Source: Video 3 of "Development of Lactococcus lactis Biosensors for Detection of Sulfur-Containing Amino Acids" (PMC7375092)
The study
The authors build strains of the bacterium Lactococcus lactis meant to report methionine or cysteine, through growth or through a fluorescent reporter, and test how they respond to these amino acids.

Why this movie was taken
It is one of four movies comparing two cysteine reporter strains, each at low (0.07 mM) and high (1 mM) cysteine. This one shows strain MGcys, which lacks peptide transport systems, in chemically defined medium with 0.07 mM L-cysteine and 0.07 mM L-methionine. The promoter of the cys operon (a putative cysteine transporter) drives GFP, so green reports cys promoter activity. Single panel: GFP (green) overlaid on the bright-field image (grey). Cells grow on a thin agarose layer at 30 °C, imaged with a 60x or 100x objective. 139 frames; frame interval and scale are not stated.

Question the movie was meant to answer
As MGcys cells grow at low cysteine, is the cys promoter active, and if so how strongly, when and in which cells?

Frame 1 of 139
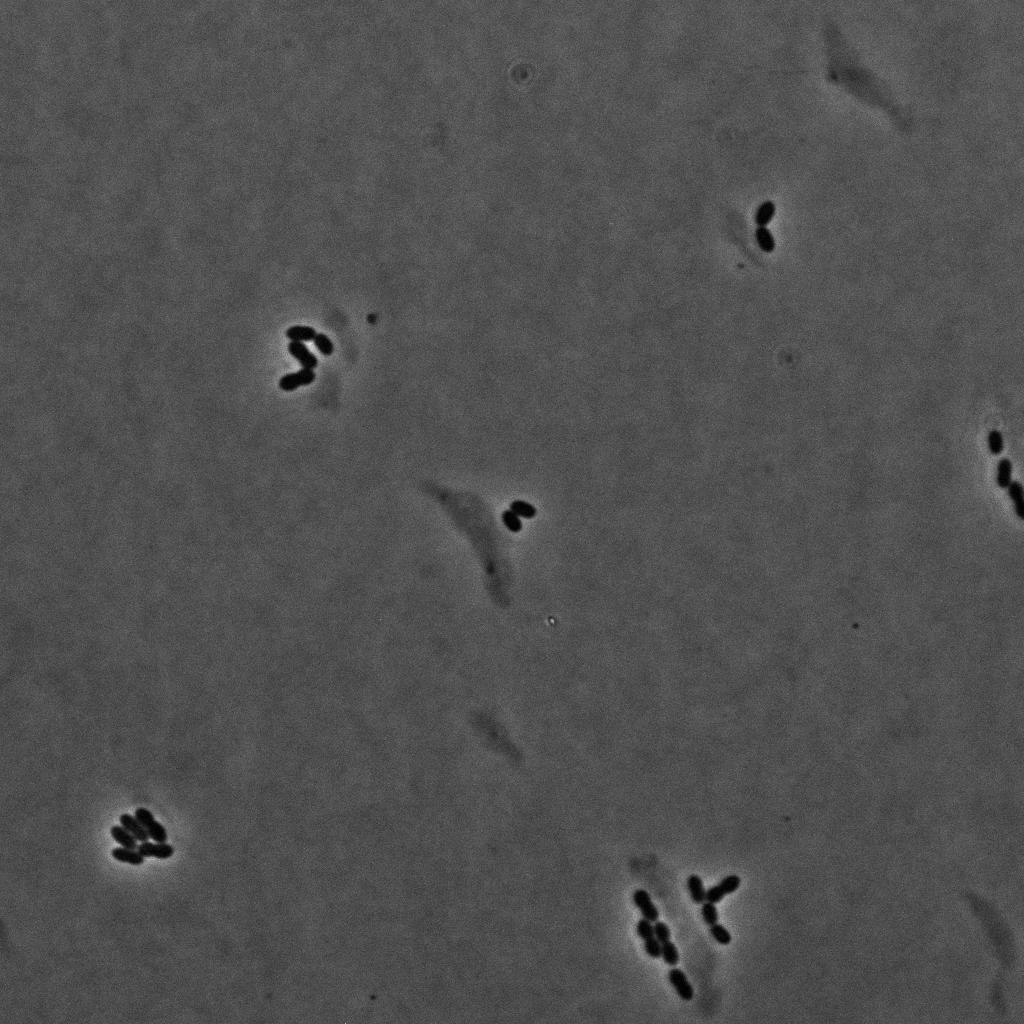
These Lactococcus lactis cells live on free amino acids: MGcys lacks peptide transport systems, so it cannot obtain sulfur amino acids from imported peptides and should depend on free cysteine and methionine, plus whatever it can synthesise. Cysteine supplies sulfur for protein and for cofactors such as iron-sulfur clusters. In other work on lactococci, sulfur amino acid genes are switched up when cysteine runs short, with the regulator CmbR sensing the pathway intermediate O-acetylserine. Here the promoter of a putative cysteine transporter operon drives GFP, so fluorescence should report how strongly each cell is calling for cysteine uptake. At 0.07 mM cysteine that demand is probably high, and colony growth may deepen it.

At the start, the founders are a few scattered groups of ovococci, from pairs to clusters of around six to eight cells. Many are bilobed with a mid-cell constriction, showing that they were dividing when plated, and sisters remain attached end to end in short, kinked chains, as expected when septation outpaces separation. The cells are uniformly dense and look intact. No GFP is visible in any of them, so promoter output is below the display threshold; whether it is off, or GFP is still too dilute or immature, cannot yet be told.

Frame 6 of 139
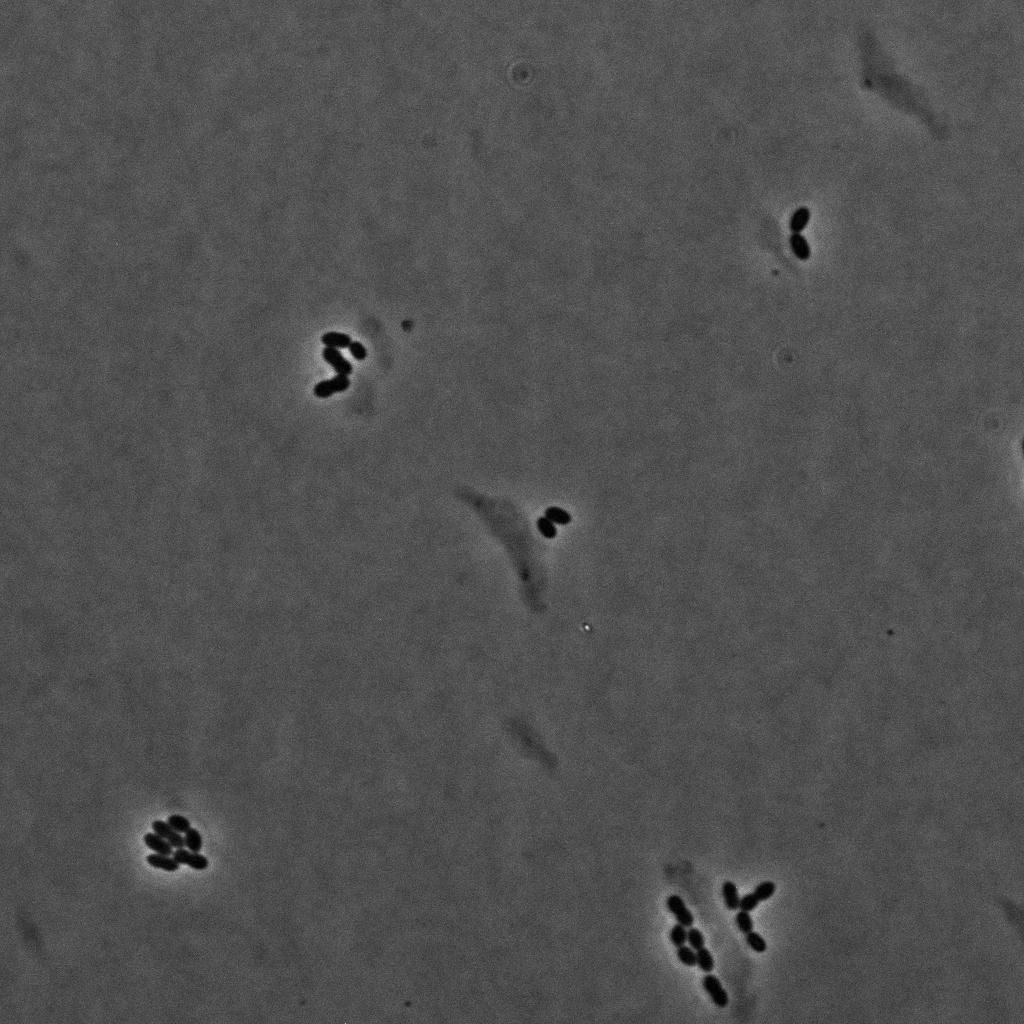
The cells are finishing divisions they had already begun when plated, while new growth remains slight. In the compact cluster near the lower left, one bilobed cell has become two daughters set at an angle, so its septum has probably closed and the joint now hinges. A neighbour in that cluster and dividing cells in the lower chains show deeper waists, consistent with peptidoglycan synthesis continuing at mid-cell. The two isolated pairs have barely changed and no new generation has appeared, so the founders may still be adjusting to the agarose and defined medium. Completing a septum needs little new biomass, so this does not yet show that cysteine supports sustained growth.

GFP remains invisible in every cell, including those dividing, so finishing a division did not bring visible cys promoter output. Carried-over sulfur reserves could delay induction, but slow GFP build-up would look the same. The groups shift together with the field, which is drift rather than motility.

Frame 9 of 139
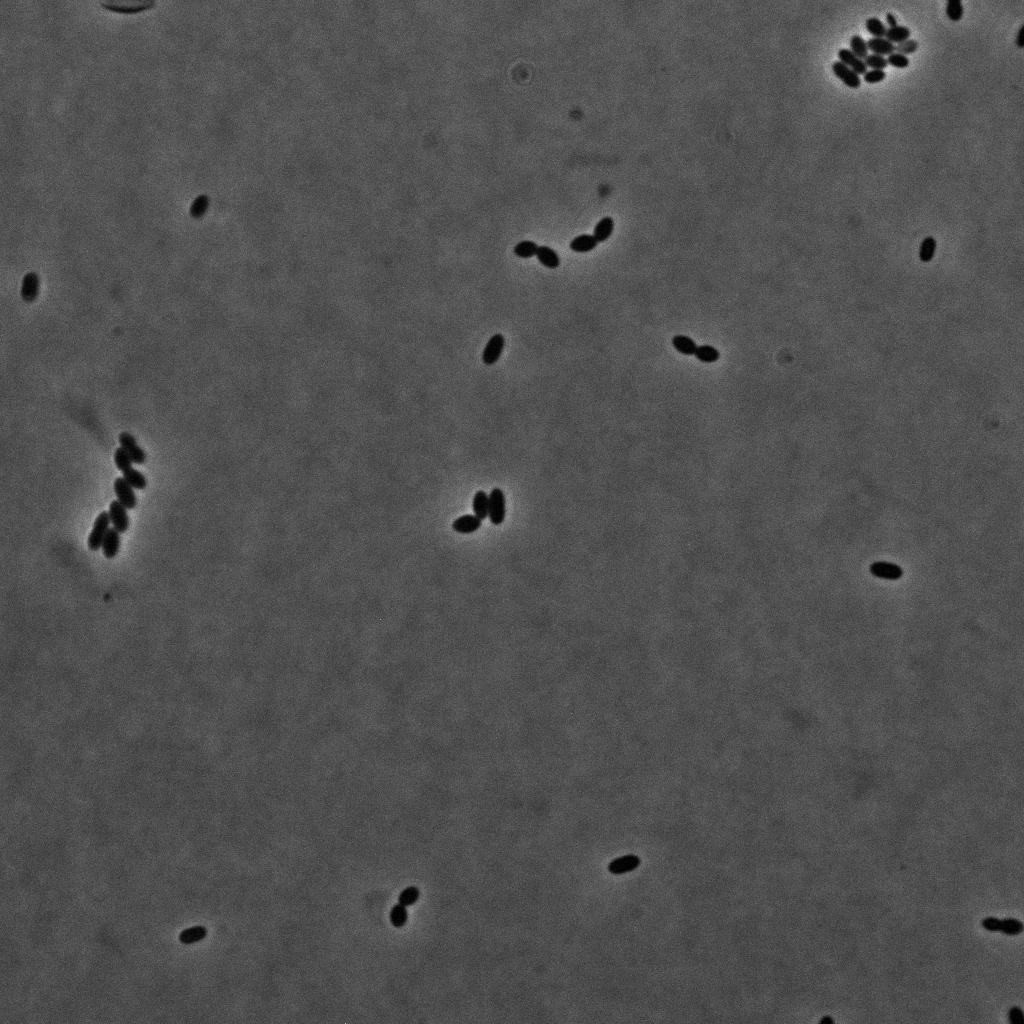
The founders followed so far are no longer in view. From frame 7 the movie shows a different field, so its larger number of cells is not growth, and its timing relative to the first field is unknown. Within this new field, the MGcys cells barely change over three frames: no new division is evident, and brief paling in some cells matches a momentary focus shift.

The new cells do sit at varied stages of the division cycle. Several are solitary ovoids, so some sisters have separated completely, while others remain in hinged pairs or in a kinked chain of about seven or eight. A compact cluster of roughly a dozen cells includes a persistently paler cell at its edge, which may have lost cytoplasm by lysis or may lie out of focus.

GFP is undetectable in singles, chains and the crowded cluster alike, so neither chaining nor close neighbours have brought visible cys promoter output. These frames are too few to judge whether induction is delayed.

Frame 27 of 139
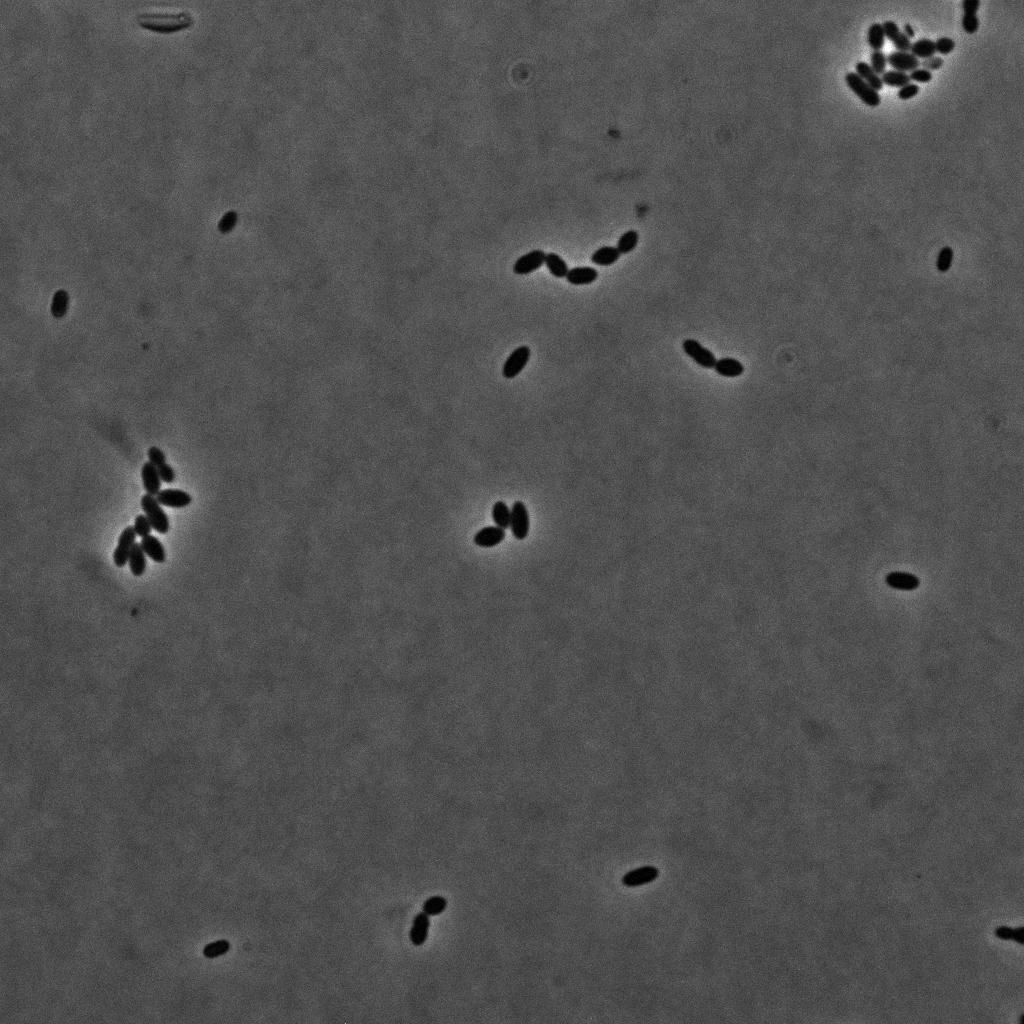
These MGcys cells have begun to grow, so at least some can turn the scarce free amino acids, or stored sulfur, into new biomass, but growth is uneven. Right of centre in the upper field, one member of a pair lengthens and divides into two linked daughters. This brings its lineage into contact with the neighbouring pair, so the five-cell row is not one family chain. Two other pairs each hold a lengthened cell with a new waist.

In the left chain, one cell splits near the lower end and another elongates and swings outward. Attached sisters probably push the chain into buckling, as the edge of the crowded cluster also spreads. Other founders are slow rather than silent: two of the larger solitary cells lengthen by about an eighth without dividing, and the central trio swells slightly, so they are probably in a longer lag. The small single beyond the left chain does not grow at all. The cluster's pale cell stays pale beside dense neighbours, favouring lysis over defocus.

GFP remains undetectable in growing and resting cells alike, so resumed growth alone has not produced visible cys promoter output. Reserves may still meet demand, or GFP may lag.

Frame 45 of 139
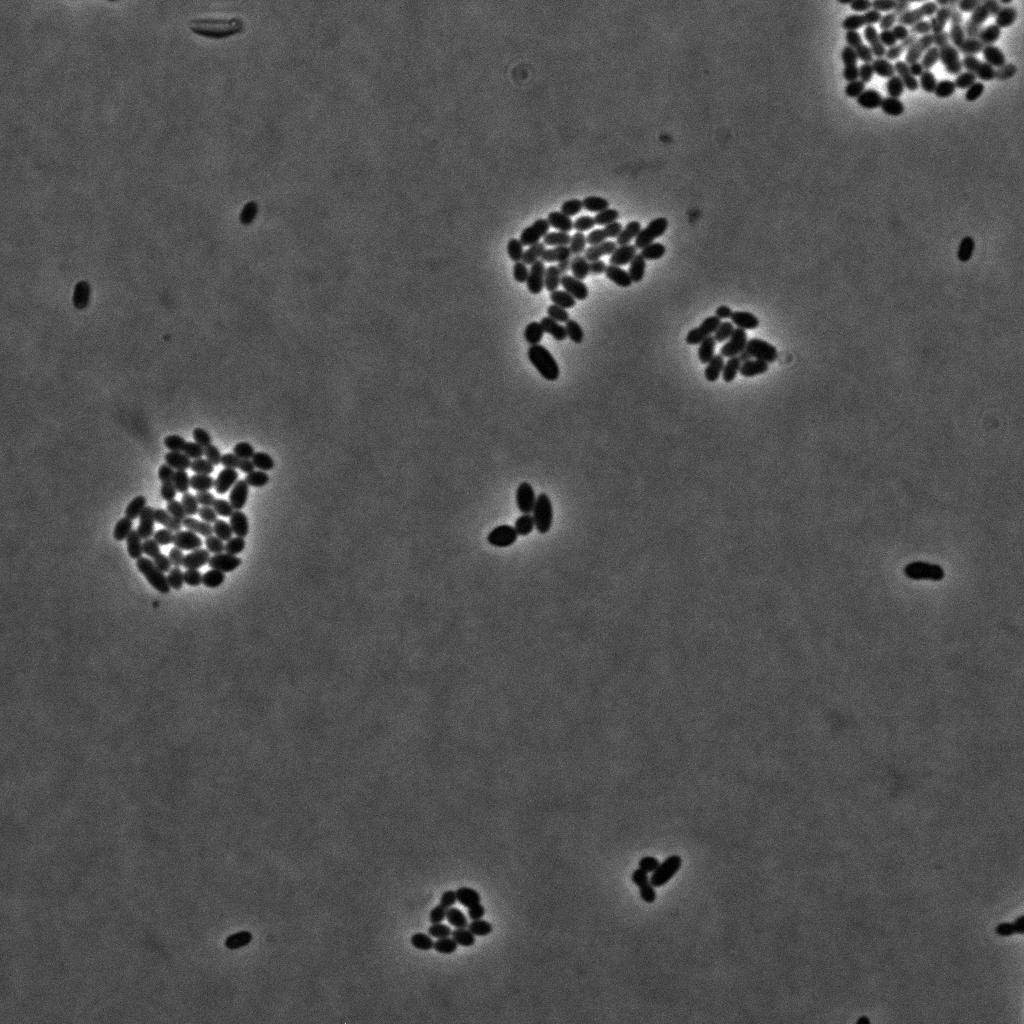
The MGcys cells have entered rapid growth: the upper central chain goes from five cells to roughly forty, about three doublings, and the other active groups manage about two or more. That much new protein would dilute carried-over sulfur several-fold, so the cells are probably now living on imported or newly made cysteine and methionine. Chains fold as attached sisters push apart, packing into single-layer microcolonies. Paler cells inside them probably reflect halo from dense neighbours, not lysis.

Several quiet founders prove to have been in long lag. The solitary cell below the central chain wakes first, then the lower one, then a trio member, and the right-hand one is just starting. Each puts out a narrower end while the old body stays wide; where this separates, the small daughter lineage multiplies first. Probably new wall is made in a narrow zone and old wall is barely remodelled. Four small singles remain dormant or dead.

GFP is still undetectable everywhere, so rapid growth has not yet brought visible cys promoter output, although growth also dilutes GFP.

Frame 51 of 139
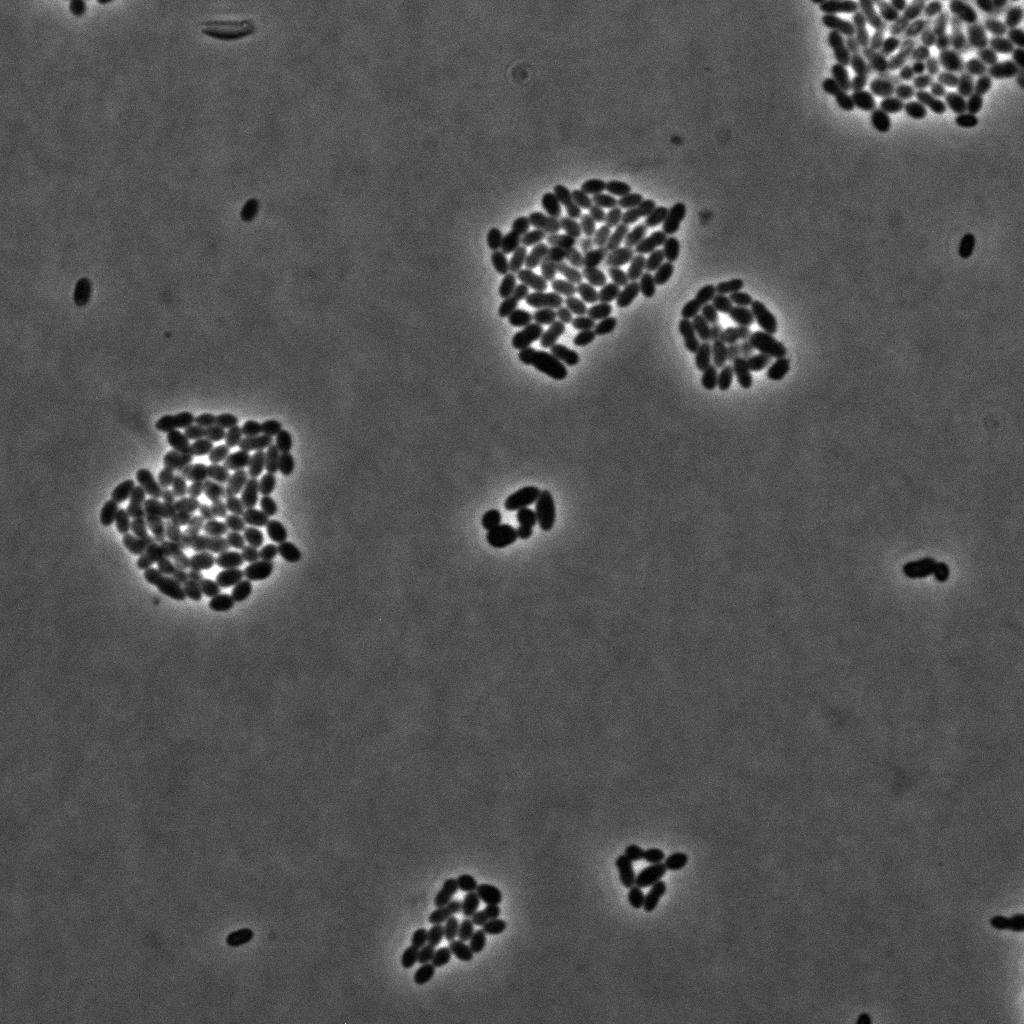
The MGcys cells are growing exponentially, with no sign yet that 0.07 mM cysteine limits them. The upper central colony nearly doubles, from a little under forty to about seventy cells. The smaller colony beside it also nearly doubles, so crowding is not yet holding the large one back. Their size gap probably reflects when each lineage left lag.

As cells lengthen and divide, they swing on their joints and push into open space. The narrow stalk below the central colony fills in, and its wide founder becomes part of the edge.

Late wakers repeat the narrow-daughter pattern: a wide cell in the central late-waking group develops a waist and puts off a smaller daughter that hinges upward, while the right-hand founder's narrow end becomes a distinct, angled lobe. The four small singles remain unchanged.

GFP is still not visible, even in the most crowded interiors. Another doubling would halve GFP that was not replenished, so cys promoter output stays off or too weak to display; sulfur supply probably still meets demand.

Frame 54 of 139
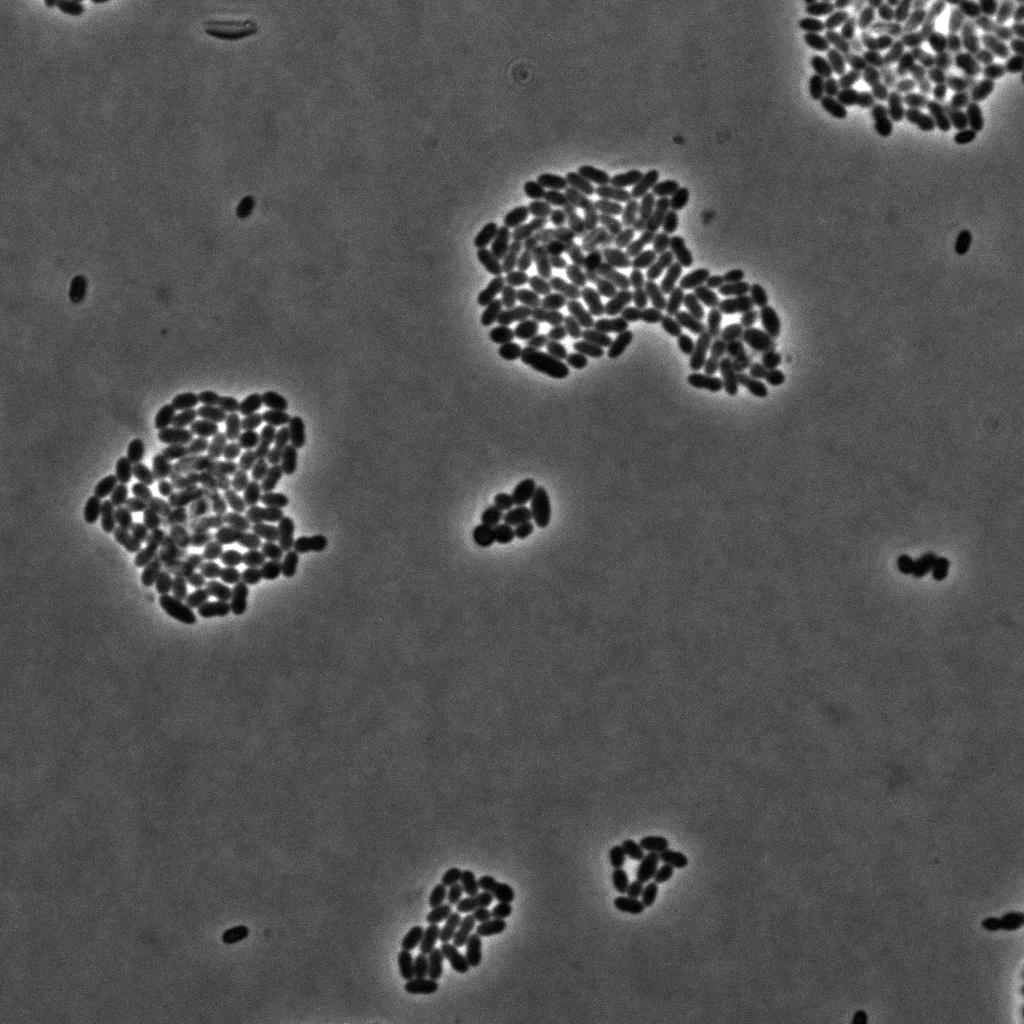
The MGcys cells keep growing exponentially, and two neighbouring microcolonies now fuse. The upper central colony and the smaller one beside it first nearly touch, then join by a narrow bridge that thickens as cells on both sides divide and turn into the gap. Ordinary pushing by growth explains this without any attraction, and the merged patch now contains separate lineages. A few interior cells in the large colonies look dark or overlapped, so some may be tilting out of the single layer.

The late wakers have caught the same rhythm. The central group adds several small daughters that close its open ring, while one wide older cell stays undivided. The right-hand founder becomes a zigzag chain of about four lobes. On the left colony's flank, a protruding cell develops a waist and becomes a linked pair. The four small singles remain inert.

GFP is still undetectable, including at the new junction, where neighbours would share local nutrients. Either cysteine is not yet locally depleted or the promoter response remains below display.

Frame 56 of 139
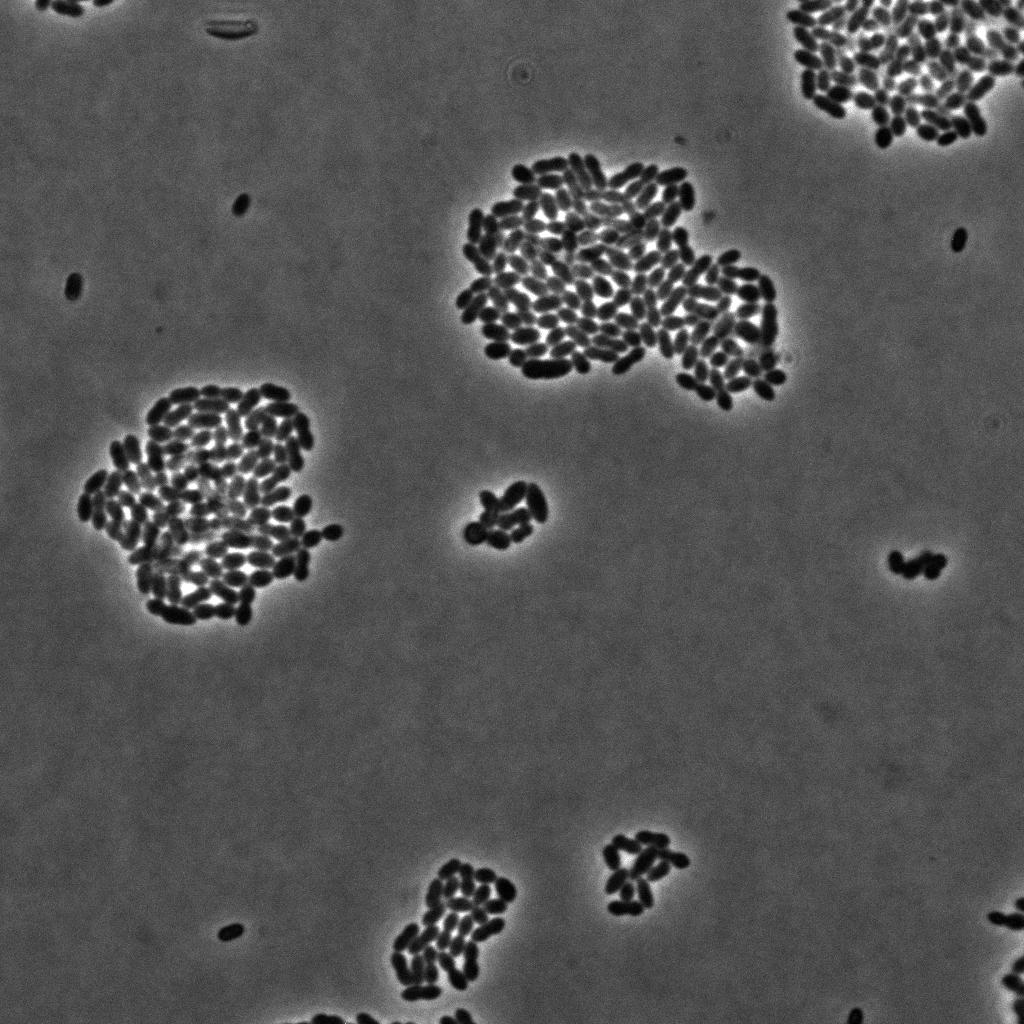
The MGcys cells keep growing exponentially, and pressure from divisions inside each colony is now rearranging its edge. The two fused lineages share a much broader front as cells turn into the notch below their junction. Along the top of the large colony, the edge row breaks: a few cells swing to point outward and a small gap opens beside them, as expected when cells inside need room faster than linked neighbours can slide apart. Dark, overlapping cells persist in this interior, strengthening the case that some are being squeezed out of the single layer. On the left colony's flank, the linked pair is pushed further out on a narrow neck.

In the central late-waking group, one small daughter hinges outward, while a wide cell beside it stays undivided. The right-hand chain folds more tightly. The four small singles remain inert, and other colonies grow in from beyond the field.

GFP is still undetectable everywhere, so even broad contact between lineages has not produced visible cys promoter output.

